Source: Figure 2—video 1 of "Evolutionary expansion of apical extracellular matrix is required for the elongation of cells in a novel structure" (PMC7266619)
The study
The authors ask how the posterior lobe, a recently evolved outgrowth of the male genitalia in Drosophila melanogaster and its close relatives, is formed by its cells during pupal development. The lobe projects from an epithelium called the lateral plate.

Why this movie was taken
It is part of the basic description of cell behaviour in the developing lobe. A living D. melanogaster pupa carrying GFP-tagged armadillo, which marks apical cell junctions, was filmed on a confocal microscope; junctions appear dark on a light background. Left: wider view. Right: enlargement of the yellow dashed box. Coloured dots mark cells tracked by hand; some are dropped late on, when signal from the medial side of the lobe makes tracking difficult. A label and dotted outline mark the posterior lobe in late frames. Scale bars 10 µm. The printed clock starts at 36:00 hours (about 36 h after pupal formation). Imaging was cooler than normal rearing, so clock times do not match standard stages; the end is judged equivalent to 48–52 h. Frame interval is not stated.

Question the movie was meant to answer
What do individual cells and their neighbours do at the apical surface as the lobe develops, and do their relative positions change?

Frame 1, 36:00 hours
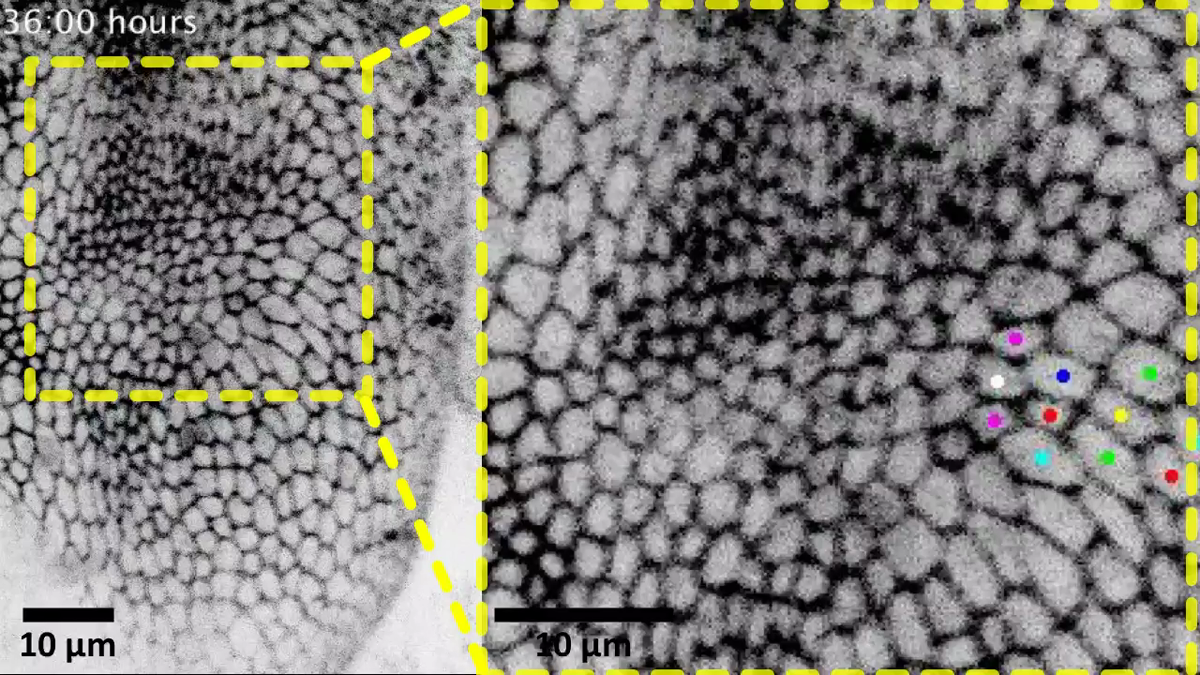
The lateral plate of the male pupal genitalia is a single-layered epithelium, and at this stage it has not visibly raised a posterior lobe. Its cells are held together near their apical surfaces by adherens junctions, where Armadillo (β-catenin) links E-cadherin, through α-catenin, to actin. Armadillo-GFP therefore outlines each cell's apex, but says little about its height or basal side.

In other epithelia, an outgrowth can come from division, from neighbour exchange, which shortens one junction and builds another, or from changes in cell shape, including lengthening along the apico-basal axis. Following marked neighbours tests exchange most directly: intercalating cells should gain and lose contacts, whereas cells that only change shape should keep them.

At 36:00 the sheet is continuous but uneven. A patch of crowded cells has apices of only about 1–2 µm with dense junctional signal, while cells around it are often 3–4 µm across, and some near the tracked group are stretched along a shared axis, suggesting anisotropic tension. The small apices probably reflect constriction or crowding, though a tilted or folded surface would also compress the outlines. The tracked cells form a compact cluster beside this patch, giving the starting neighbour map; no rounded, dividing cell is obvious.

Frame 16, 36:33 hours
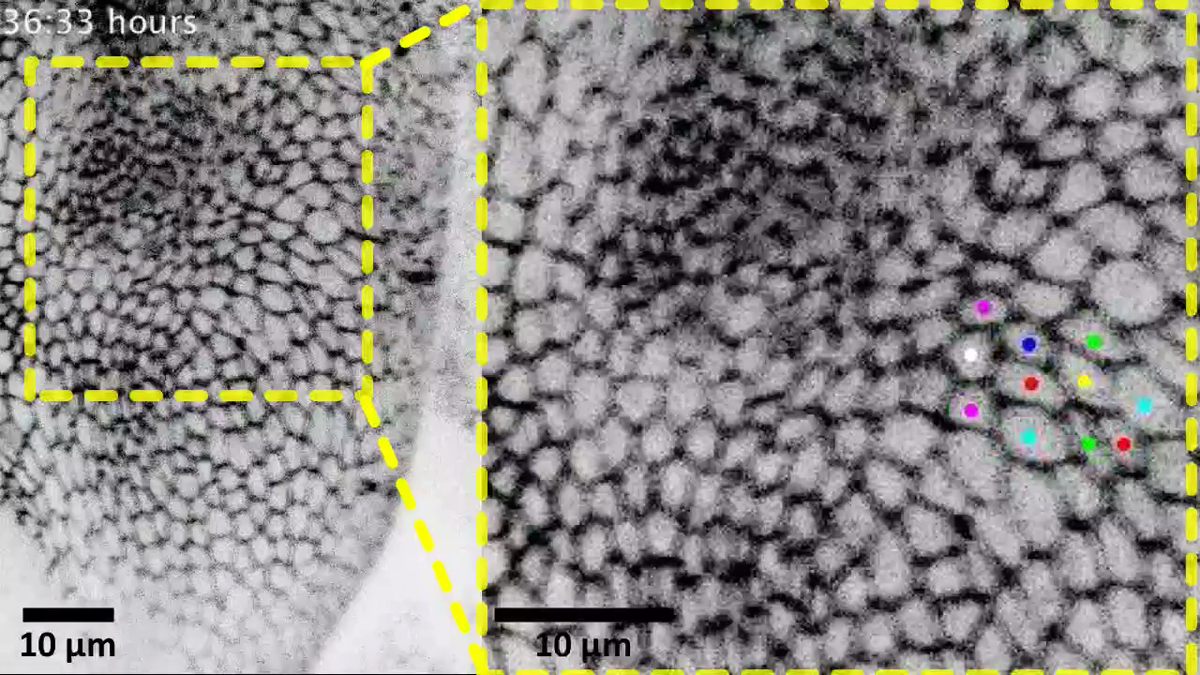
The epithelium is already deforming around the tracked cells, although no lobe is evident. The group moves about 2.4 µm, partly toward the crowded patch, shortens by about a fifth along its long axis and widens by about a seventh across it. A dense landmark near the plate's free edge shifts about 5 µm in broadly the same direction, so movement of the whole genitalia or drift probably carries the cells, with a smaller local compression or shear on top; a shift in focal surface could add to it.

The cells keep nearly the same order, and their apices change shape. Cells just beyond the group that were stretched now look shorter and rounder, so the anisotropic tension I suggested was transient or has been relieved. Some contacts may be shifting: the yellow-dotted cell and the lower green-dotted cell have moved apart, from about 2.5 to 3.5 µm, but a completed exchange cannot be resolved. Where a small, strongly outlined apex lay beside the group, an open apex 3–4 µm across is present from 36:11, so that cell probably re-expanded rather than left the surface. No division is evident.

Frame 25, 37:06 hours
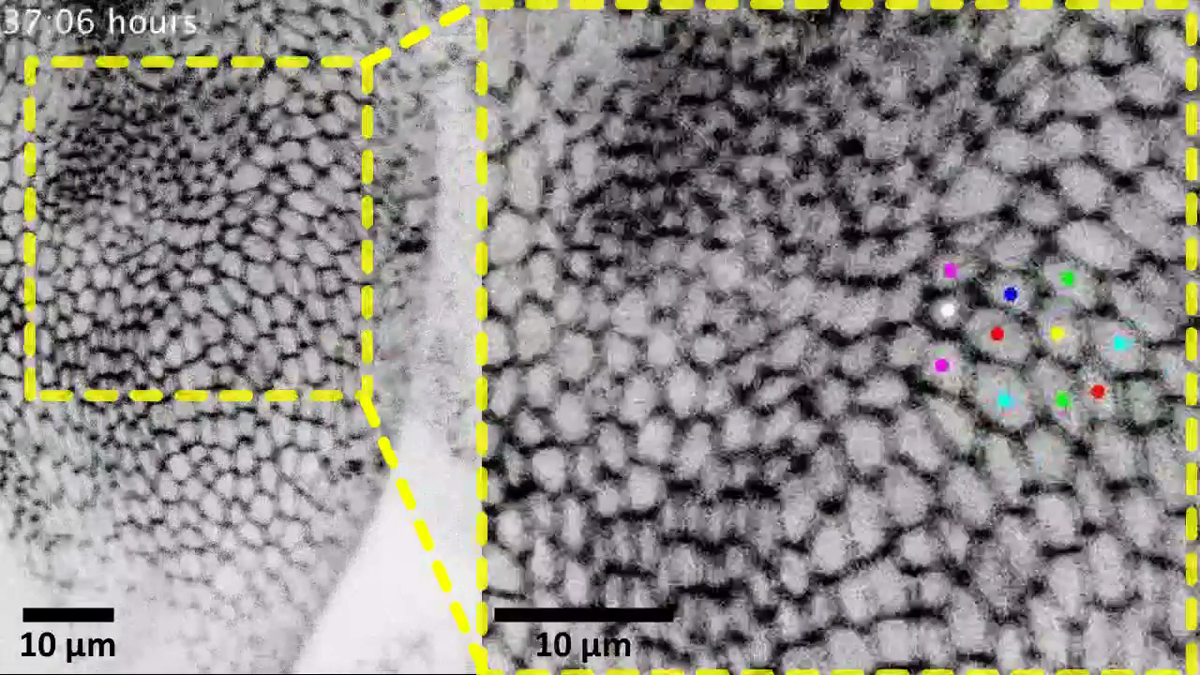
The tracked cells are carried about 3 µm as a coherent patch, at a fairly even pace, with their neighbour order intact. A landmark in the tissue beyond the plate's free edge shifts by a similar amount, so much of this is again probably movement of the whole genitalia, or drift.

Once this shared motion is set aside, a smaller deformation remains: the group widens by about 10% across its long axis while its length hardly changes, so the shortening I described has not continued. Individual apices reshape without a clear neighbour swap. The white-dotted cell contracts to a small, heavily outlined apex, while the adjacent red-dotted cell goes from elongated to rounder. Such changes could reflect fluctuating actomyosin tension, though myosin is not labelled and surface tilt would also alter apparent area. Neither division nor a raised lobe is evident; so far the cells change shape more than position.

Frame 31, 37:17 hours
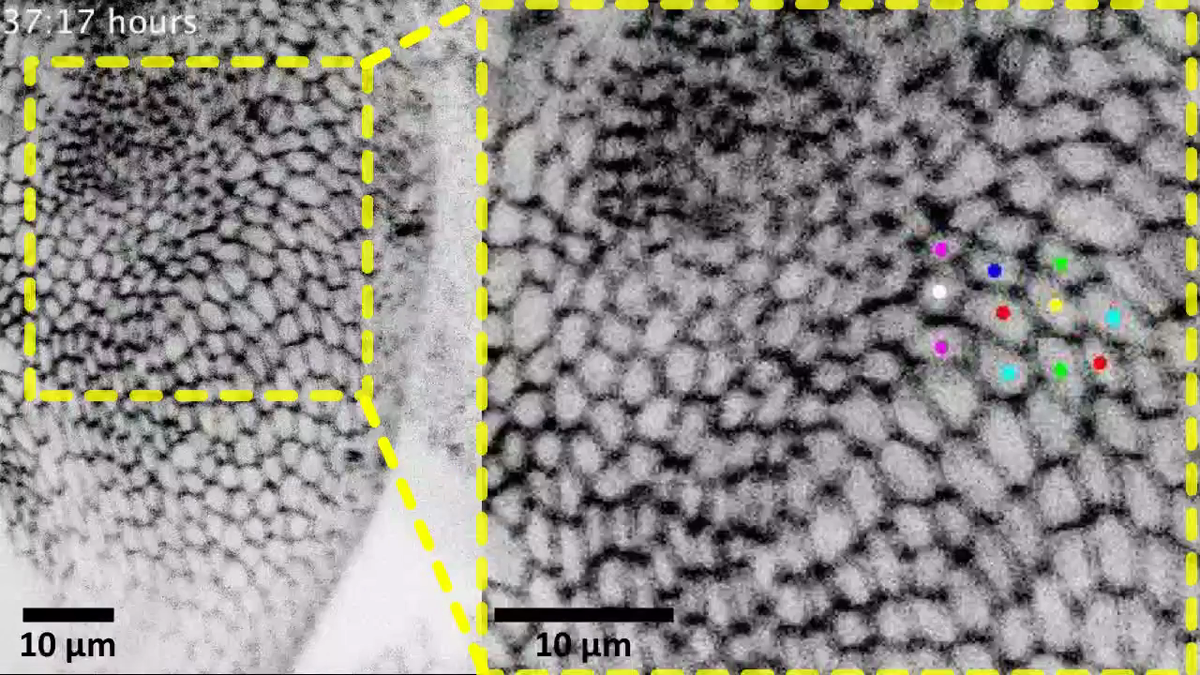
The lateral plate epithelium keeps deforming reversibly, with no lasting rearrangement. Over these 11 minutes the tracked patch moves about 1.3 µm, and landmarks beyond the plate's free edge move the same way by at least as much, so whole-organ motion or drift still dominates.

Within the patch, the row nearest the crowded apices lags, so the group narrows by roughly 8% across its long axis, undoing most of the earlier widening. The white-dotted apex re-expands and its red-dotted neighbour becomes oblong again, which favours fluctuating apical tension over committed constriction. Cells just beyond the group, on the side away from the crowded patch, now look stretched along a shared oblique axis, probably from local shear, although surface tilt could contribute.

The red-dotted cell shifts about 1 µm away from the white-dotted cell and toward the yellow, so the white–red contact may be shortening, but no completed exchange is resolved. I see no division or raised lobe.

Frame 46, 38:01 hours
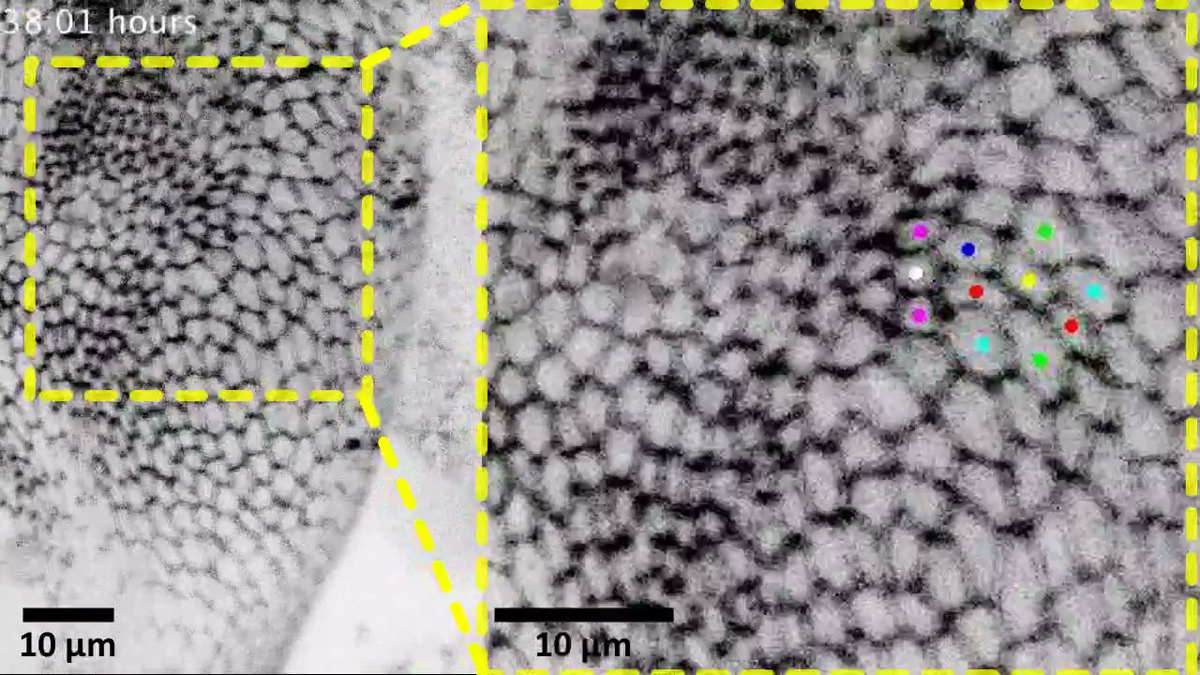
The cells of the lateral plate keep reshaping while holding almost the same neighbour map. The tracked patch moves about 2 µm over 44 minutes, and landmarks beyond the free edge move broadly the same way, so shared movement or drift still contributes.

Early on, the inner red-dotted cell closes in on its white- and blue-dotted neighbours while the adjacent lower cyan-dotted apex swells; both changes largely reverse by 38:01. This looks like neighbours trading apical area under fluctuating tension, and it weakens my suggestion that the white–red contact was being lost. The stretched cells beyond the group also become rounder again.

A more lasting change is that the lower green-dotted cell sits about a quarter farther from the yellow, while the outer red-dotted cell moves closer to yellow. Their contact may be shrinking, but the flanking outer red and lower cyan cells have not converged, as a completed exchange would predict. I see no clear division or lobe.

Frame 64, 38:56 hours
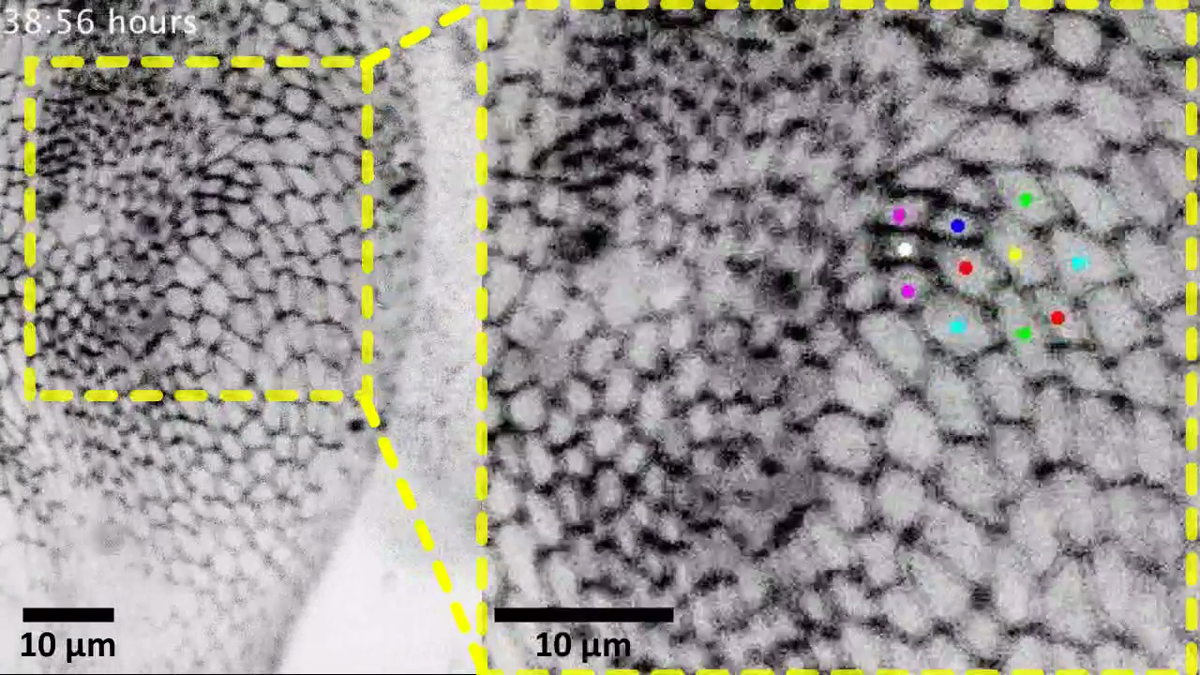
The lateral plate epithelium still keeps its neighbour map, while the crowded tissue beside the tracked cells changes more. There the mosaic of small apices loses sharpness from about 38:23, and diffuse patches of Armadillo signal lie among less distinct outlines by 38:56. The surface is probably tilting or beginning to fold, so junctions are viewed obliquely; a focal shift could look similar, and no lobe is recognisable.

The tracked patch moves about 1.5 µm overall. At its border with the crowded region, the white-dotted cell and its upper magenta neighbour draw about a fifth closer, their apices flattened between heavily marked junctions. This suggests local compression, perhaps from the changing surface next door, rather than intercalation.

The outer red-dotted cell moves back from yellow and farther from lower cyan, whereas the yellow–lower green spacing hardly changes. This corrects my view that outer red's approach was lasting and further weakens the case for an exchange there. I see no clear division.

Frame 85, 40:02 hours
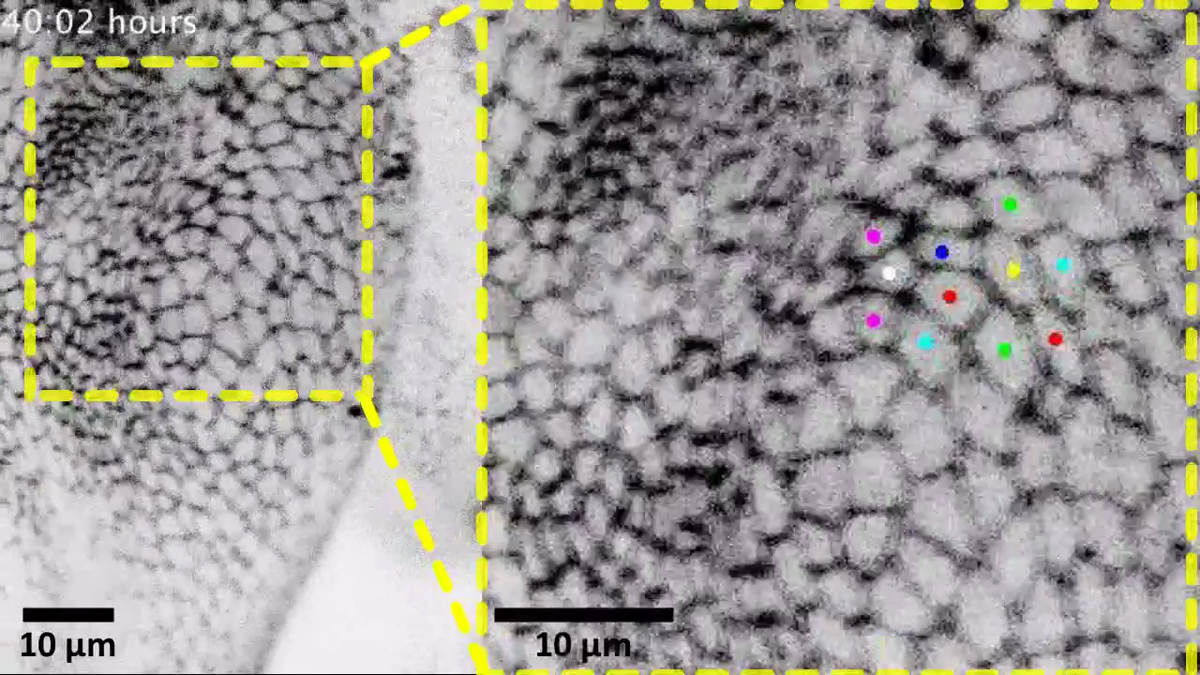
The tracked cells now move relative to tissue beyond the plate's free edge, so whole-organ drift alone no longer explains their path. The patch shifts about 1.4 µm overall, largely parallel to that edge, while landmarks across it move roughly the opposite way by about 2 µm. Probably this is local flow or shear, though a changing surface tilt would also displace outlines.

The patch stretches unevenly, by nearly a fifth along one axis, without a resolved neighbour swap. Yellow separates from the inner red and upper green cells by roughly a fifth to a third, while drawing closer to outer cyan. Outer red and lower cyan separate further, the opposite of what an exchange across the yellow–lower green contact would predict. Outer red is also leaving outer cyan steadily, their spacing growing from 2.3 µm at 38:01 to 4.2 µm now, although the two still share a junction. The white-dotted apex opens again by 40:02, so its compression was not lasting.

In the crowded region, diffuse Armadillo patches come and go, and clearer apices return in places. This weakens my suggestion of progressive folding; no lobe or clear division is evident.

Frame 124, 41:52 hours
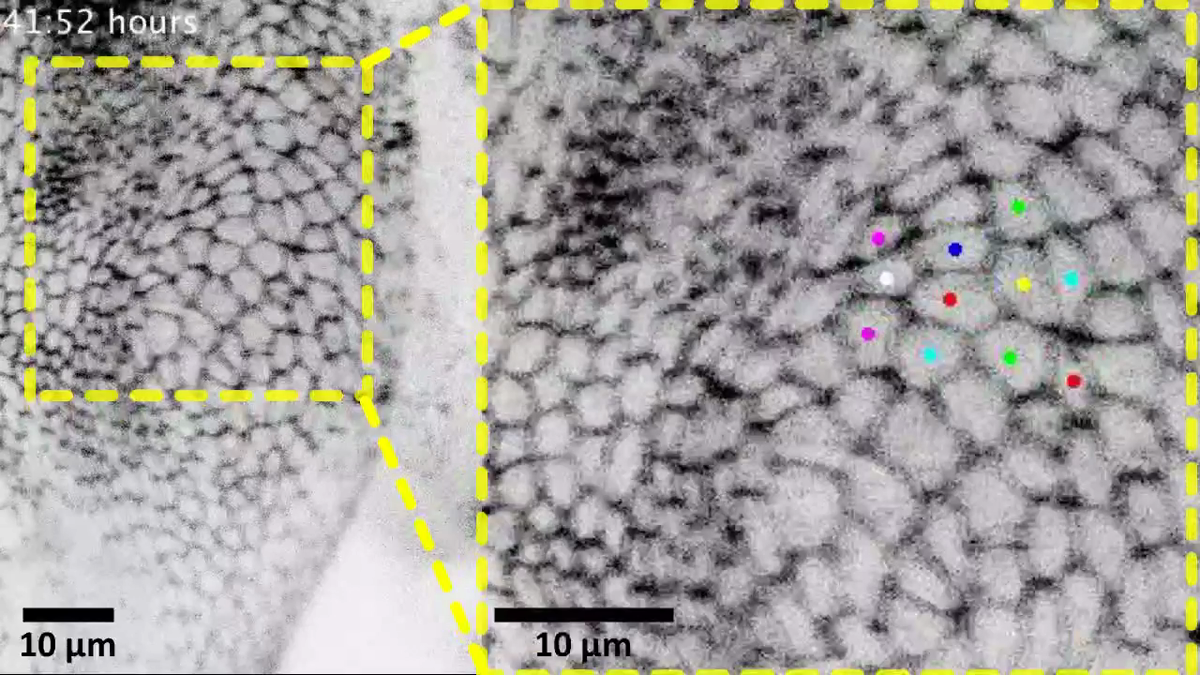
A cell leaves the surface of the lateral plate about 5 µm from the upper green cell. Its untracked apex, roughly 3 µm across at 40:46, shrinks to about 1.5 µm by 41:30; at 41:41 only a dense, star-shaped Armadillo knot remains, and by 41:52 its neighbours meet there along a thick junction. Delamination with neighbours closing over the cell would look like this, though nothing here shows what drove it or where the cell went.

The tracked cells keep their order while their apices enlarge: the area enclosed by the patch grows by about a quarter. Outer red goes on leaving outer cyan, from about 4 to 6 µm, and also separates from yellow and lower green; the outer red and outer cyan apices still appear to meet at a short, thick junction, so no exchange is completed. Blue moves about a third farther from white as its apex broadens. Yellow and lower green draw together by about a quarter at 40:35, then return.

Landmarks beyond the free edge shift about 3 µm while the patch moves well under 1 µm the other way, supporting continued relative movement. Beside the patch, large apices of 4–5 µm border a zone of blurred junctions, probably a slope between differently angled surfaces. No lobe or completed division is evident.

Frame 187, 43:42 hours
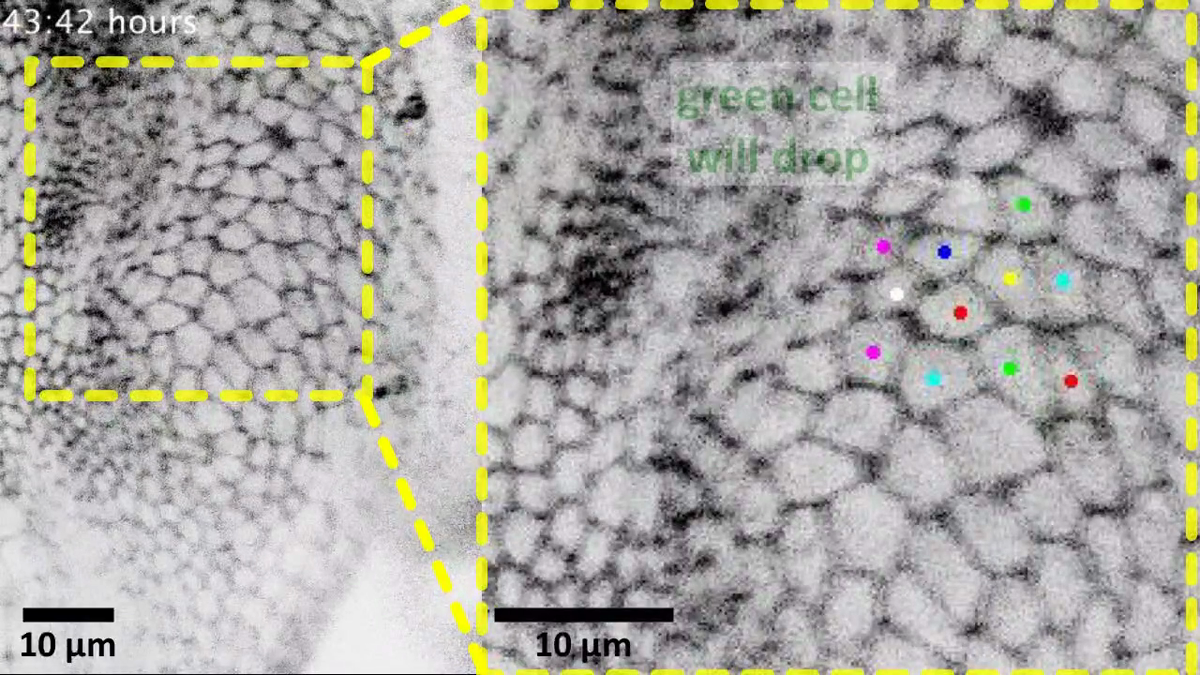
Two more cells leave the surface of the lateral plate, both close to the tracked group. One borders lower green and outer red: its apex narrows from about 2.5 µm to 1.5 µm by 42:14, becomes a dense, star-shaped Armadillo knot at 42:25 and is a plain junction by 42:47. The other lies about 5 µm from upper green: its apex is about 4 µm across at 43:20, only about 1.3 µm at 43:31, and a compact star at 43:42. With the earlier loss this makes three closing apices in about two hours, a local thinning-out that could relieve crowding or remove dying cells; neither is reported by Armadillo.

The tracked group lengthens about a tenth parallel to the plate's free edge and narrows by roughly 5–10% across it, while its centre moves only about 0.5 µm. Yellow and lower green separate by about a fifth, and inner red, now rounder, shifts toward yellow late in the interval, with no resolved neighbour swap. The outer red–outer cyan gap pauses near 6 µm.

Around the group, large polygonal apices meet the crowded, blurred tissue at a sharper border, perhaps a steepening surface or early fold, though focus could contribute; no lobe is clear yet. The stillness at 43:42 is an annotation pause, and "Green cell will drop" announces a later change.

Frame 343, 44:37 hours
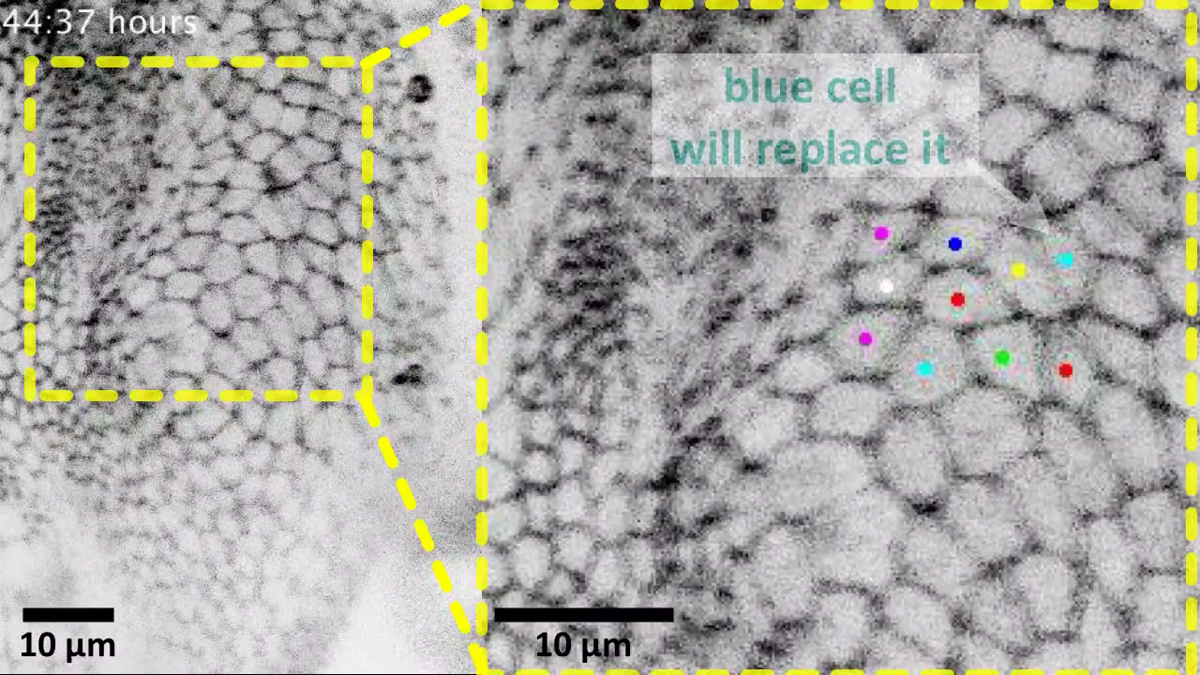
The sheet now loses a tracked cell: upper green narrows from an open apex at 44:04 to a small triangle at 44:15 and is gone by 44:26, leaving a dense Armadillo-marked junction at its former site. Outer cyan moves about 1.2 µm toward the vacancy, roughly twice the patch's shared shift, as the annotated replacement predicts, though that replacement is not yet complete.

The star-shaped focus nearby meanwhile thins to an ordinary junction, as expected if that cell too had closed its apex and left. Upper green is therefore the fourth loss near the patch in about three hours. These cells probably dropped below the apical surface, their neighbours' junctions closing over them. In other epithelia such delamination can involve actomyosin constriction, with or without apoptosis; neither is labelled here. This is cell loss, not a resolved intercalation.

The remaining tracked cells keep their order, although blue–white spacing widens by about a quarter. Crowded junctions beside the patch form a more banded zone, consistent with a steepening surface, but no lobe is clearly outlined.

